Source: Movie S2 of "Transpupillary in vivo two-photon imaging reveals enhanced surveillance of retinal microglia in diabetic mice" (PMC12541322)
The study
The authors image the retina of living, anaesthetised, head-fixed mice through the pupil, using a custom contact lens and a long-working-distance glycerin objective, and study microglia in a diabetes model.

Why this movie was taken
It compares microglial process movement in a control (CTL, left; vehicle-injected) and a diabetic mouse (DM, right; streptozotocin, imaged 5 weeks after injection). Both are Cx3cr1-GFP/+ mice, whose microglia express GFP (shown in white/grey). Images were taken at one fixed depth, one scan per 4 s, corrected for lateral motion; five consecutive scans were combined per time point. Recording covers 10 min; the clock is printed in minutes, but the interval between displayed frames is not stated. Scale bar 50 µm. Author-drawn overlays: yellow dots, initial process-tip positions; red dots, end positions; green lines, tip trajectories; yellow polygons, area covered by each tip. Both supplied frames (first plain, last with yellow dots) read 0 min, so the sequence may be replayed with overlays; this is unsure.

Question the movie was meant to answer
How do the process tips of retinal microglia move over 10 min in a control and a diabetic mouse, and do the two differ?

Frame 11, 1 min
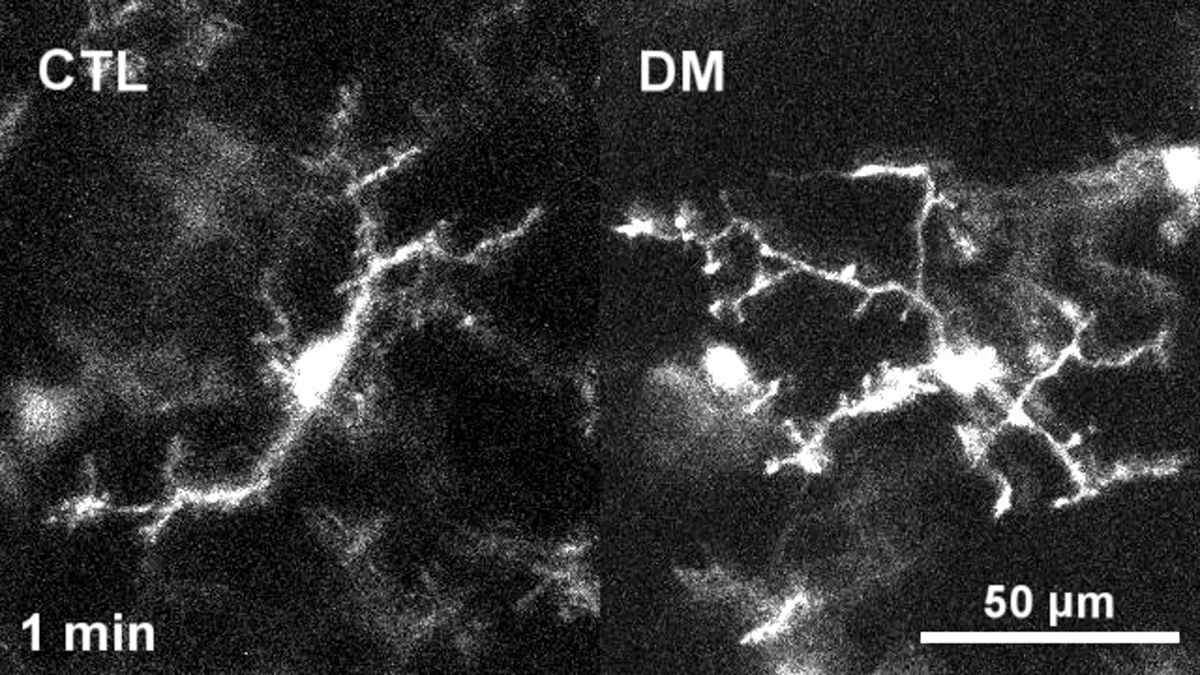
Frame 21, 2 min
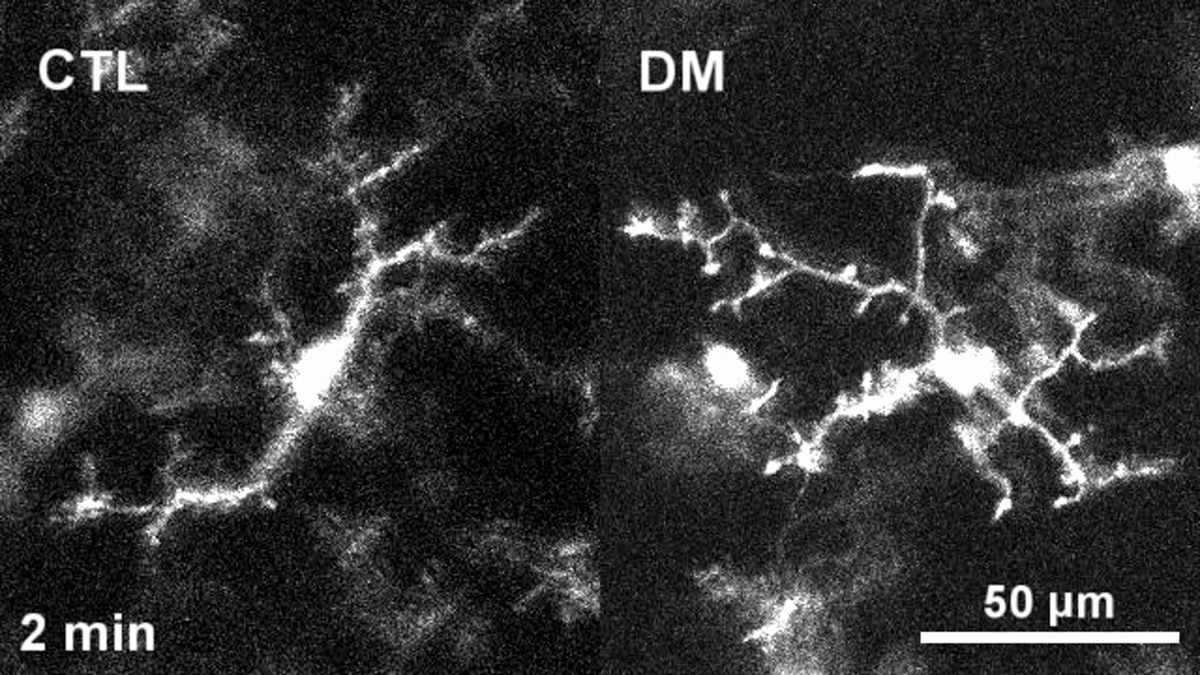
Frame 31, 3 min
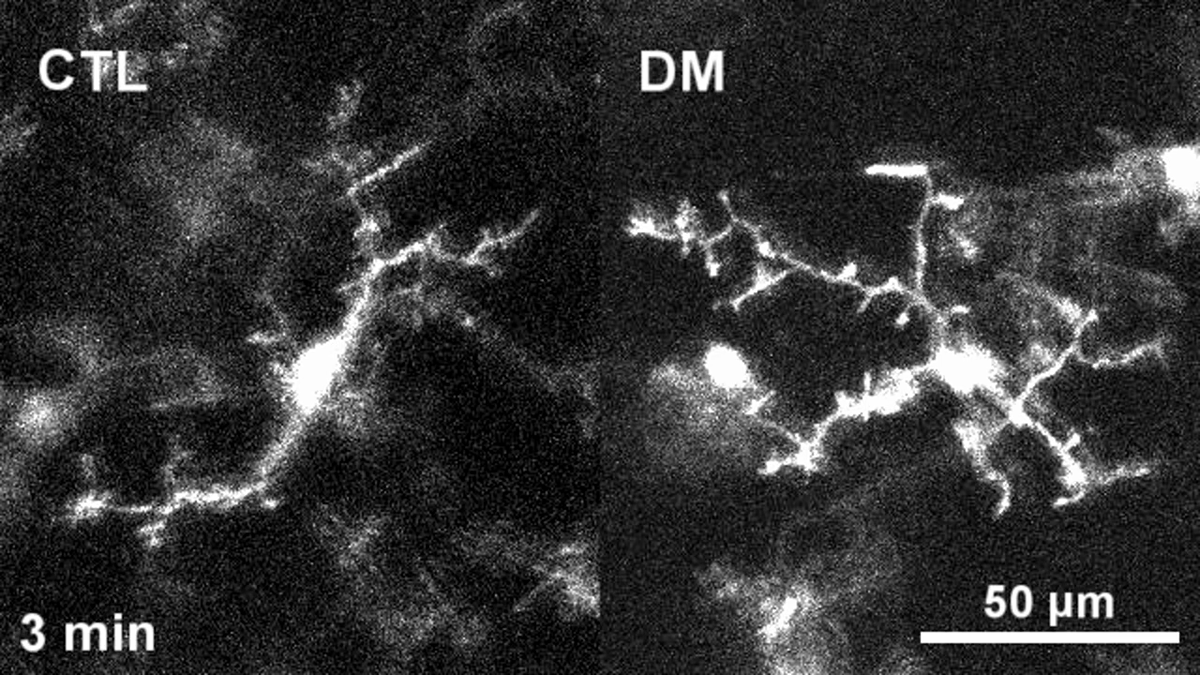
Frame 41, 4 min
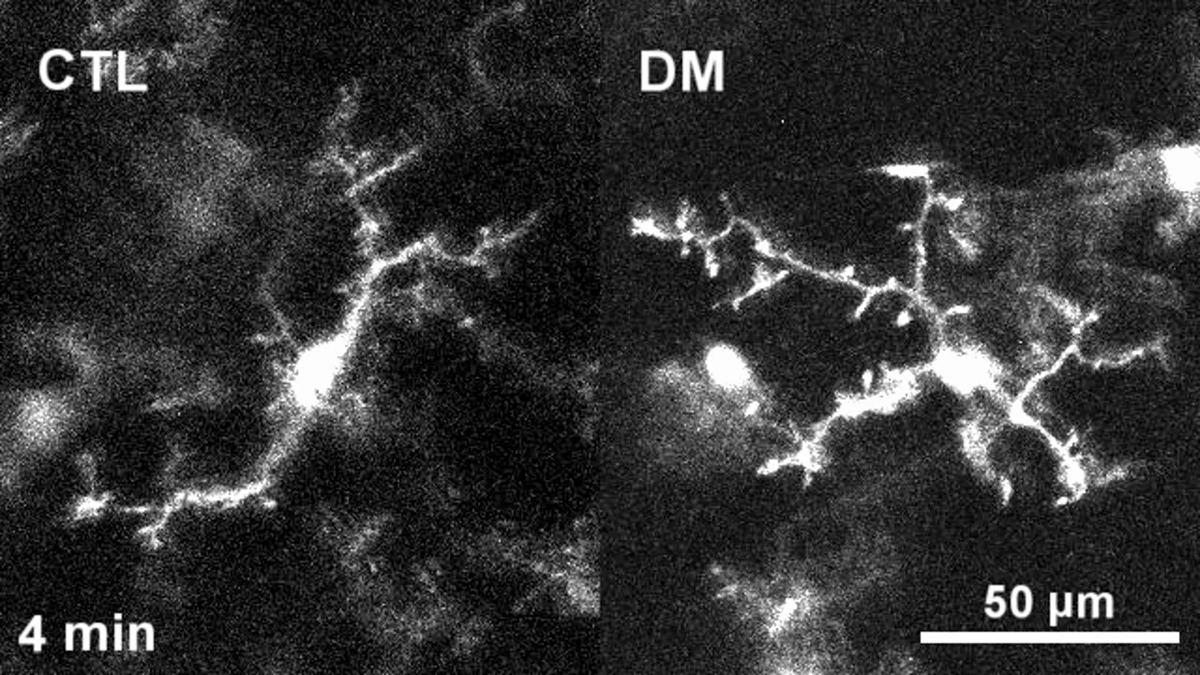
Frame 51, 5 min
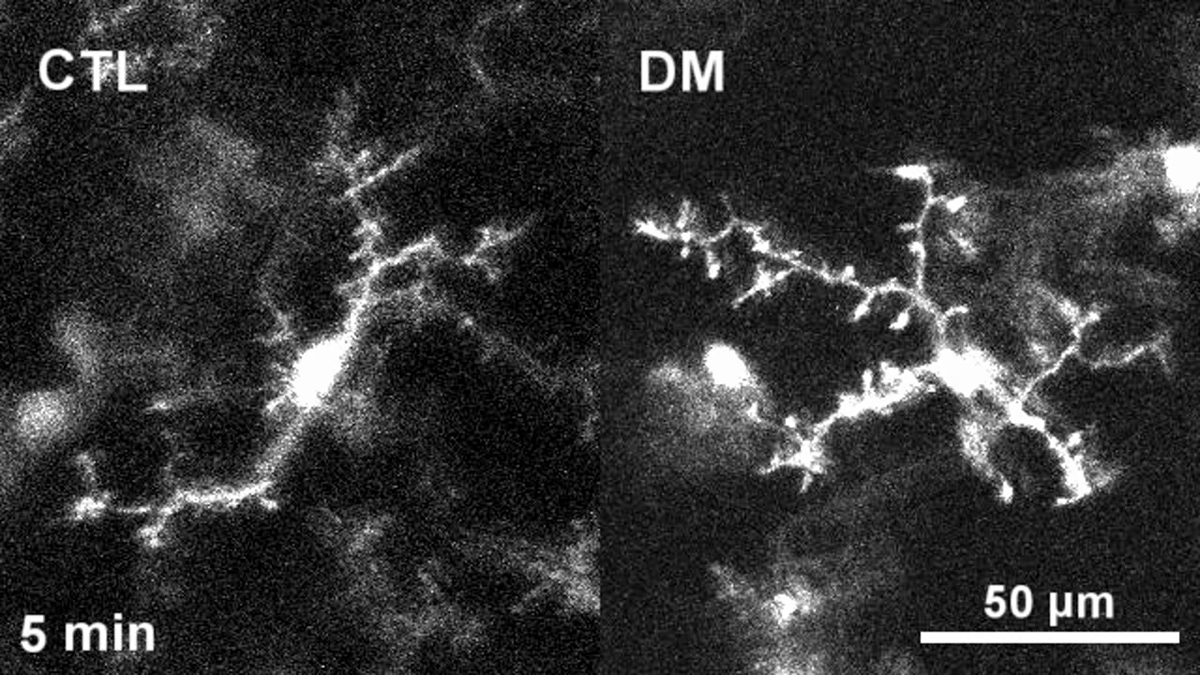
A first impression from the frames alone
Three distant processes of one microglion start their fast withdrawal in the same window. Seen: the bent arm barely changes from 0 to 2 min, shortens by about 2-3 µm per minute from 2 to 5 min, then slows. The outward lower-right twig also loses most of its length between 2 and 5 min, and the twig by the neighbour shortens at 3 min and is a stub at 5 min. Two hair-thin threads also fade at about 3 min. The notes read turnover as purely local, but this shared onset suggests that a cell-wide or field-wide signal (for example a change in calcium, cAMP or membrane potential, or a pulse of local purine) may sit on top of local control. The signal is a guess. A small focus shift near 3 min is a real alternative, since the knobs near the soma look cut off from their shafts then, but it would not easily give steady shortening over the next two minutes.

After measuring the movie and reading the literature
Distant microglia branches may speed up together
In one retinal immune cell of a diabetic mouse, 8 of 19 tracked branch tips made their fastest move in the same minute, but about as many moved outward as inward, so this is at most a shared burst of movement in one cell, not a shared withdrawal, and its cause is untested.

First, what could not be tested: no signal was imaged, there is one diabetic cell, and no second diabetic movie exists. The cause is untested, and repetition too.

The first reader saw three distant branches of a diabetic microglion begin fast withdrawal between 2 and 5 min and proposed a cell-wide signal. The movie holds ten images, one per minute, replayed with the authors' tip marks.

The retractions are real. The bent arm falls from 13.9 to 1.6 µm and the lower-right twig from 17.0 to 3.6 µm; both are fastest at 2-5 min, though both were shrinking at about 1.2 µm/min before. The branch by the neighbour starts at 2-3 min, pauses, then moves fastest at 6-7 min. So 2 of 3 have their fastest phase in the window.

It is not a cell-wide withdrawal. A far-left tip shrinks steadily and a lower-left tip extends (Fig. 3D). At 3-4 min, 8 of 19 tips move toward the soma and 6 away.

Yet timing may be shared. The fastest step falls at 3-4 min in 8 of 19 tips (p = 0.005), and this survives removing common displacement; the control cell has at most 4 of 18 in one minute (p = 0.84). Arm and twig rates correlate, r = 0.84, p = 0.01. Against this, without the three named branches 6 of 16 peak then (p = 0.052) and the any-window test gives p = 0.25; sliding three whole curves gives 0.12-0.16. The two-branch sliding test cannot fall below 0.11. My sector-area test found no synchrony here or in five Movie S1 cells, but it has little or no power when only some sectors change, so it counts little.

A large focus shift is unlikely: contrast is stable against a blur control and neighbouring structures do not change specially then. Local depth change and manual-tracking error remain possible, since no z-stacks were taken.

I favour mostly independent turnover with partial chance overlap (about 50%), then a shared burst of mixed movement (30%), tracking or depth effects (15%) and a true withdrawal signal (5%).

The paper plots these trajectories (Fig. 3C) and reports faster retraction in diabetes, but Figs 2-4 and S6 show no timing between branches. The nearest paper opened, PMC12772526, describes processes as independent at rest but synchronised by widespread stimuli. What is left as new is one possible unprovoked burst in one cell.

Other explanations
Shared burst of tip movement in this cell, both inward and outward, around 3-4 min (about 30%). For: 8 of 19 tips, any-window p = 0.004, survives removal of common displacement (8 of 19, p = 0.002), absent in the one control cell. Against: depends heavily on the three named branches (16 others: p = 0.05 and 0.25); single cell. Free permutation also ignores that successive steps of one tip may be correlated, which makes its p values too small.

Cell-wide withdrawal signal, as first written (about 5%). Against: mixed directions and the steady and extending branches. Calcium, cAMP, voltage and purines were not imaged.

Focus, depth change or manual-tracking error contributing to the shared minute (about 15%). For: single fixed plane, no z-stacks; hand-tracked tips; threads appear and vanish; the ascending shaft brightens 142 to 253; image difference is largest, by a little, at 2-3 min (18.7 versus 17-18). Against: neighbouring structures show no special change at 2-4 min, contrast is stable, and arm and twig shorten progressively in raw pixels. Local depth tilt is not excluded.

Lateral motion: rejected (at most 0.8 px). Bleaching: not supported; saturated area rises slightly.

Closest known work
PMC12772526 (opened; microglial calcium in awake mice) is nearest. Same: it says microglial processes appear to act independently with no overall synchronicity (citing Davalos 2005, Nimmerjahn 2005), and that widespread changes such as injury or raised circuit activity can synchronise motility. Differs: calcium study of microglia exposed at the brain surface, not retina or diabetes, and no spontaneous minute-scale burst in the passages read. Left as new: at most one possible unprovoked shared burst in one diabetic retinal microglion.

PMC12541322 (source, opened): same cell and trajectories; no timing analysis found.

PMC7402678 (abstract only): few spontaneous calcium transients; neuronal hyperactivity raises process calcium, often with extension. No joint timing in the abstract.

PMC5783715 (abstract only): blocking THIK-1 depolarises microglia and reduces ramification; a drug or knockout effect, not spontaneous.

PMC3026789 (opened, keyword search only, no passage matched): microglial motility in retinal explants under neurotransmission; no test of synchrony located.

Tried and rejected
My first verdict ('not real, chance overlap, about 80%') is withdrawn: it leaned on a two-branch sliding test with a floor of 0.11 and on a sector test with almost no power for partial synchrony. Low-threshold sector area missed its positive control. The high-pass version flags the CTL panel (r = 0.17, p = 0.017), where total area alternates in sign (+391, -324, +329, -395, +593...), probably brightness or focus flicker; so the control cell is not clean by every measure. Cutting the neighbour twig's later phase gives p = 0.01, rejected as selective. First tip linking lost tips 6, 15 and 17 in some intervals; tests on it gave p = 0.03 for 19 tips, 0.09 without those three, and a last-interval peak of p = 0.014 without the named branches as well. Relinking recovers them using nearby marks for merged dots; two tips remain approximate. Gain/loss counts were dominated by noise. A straight profile failed on the bent neighbour twig.

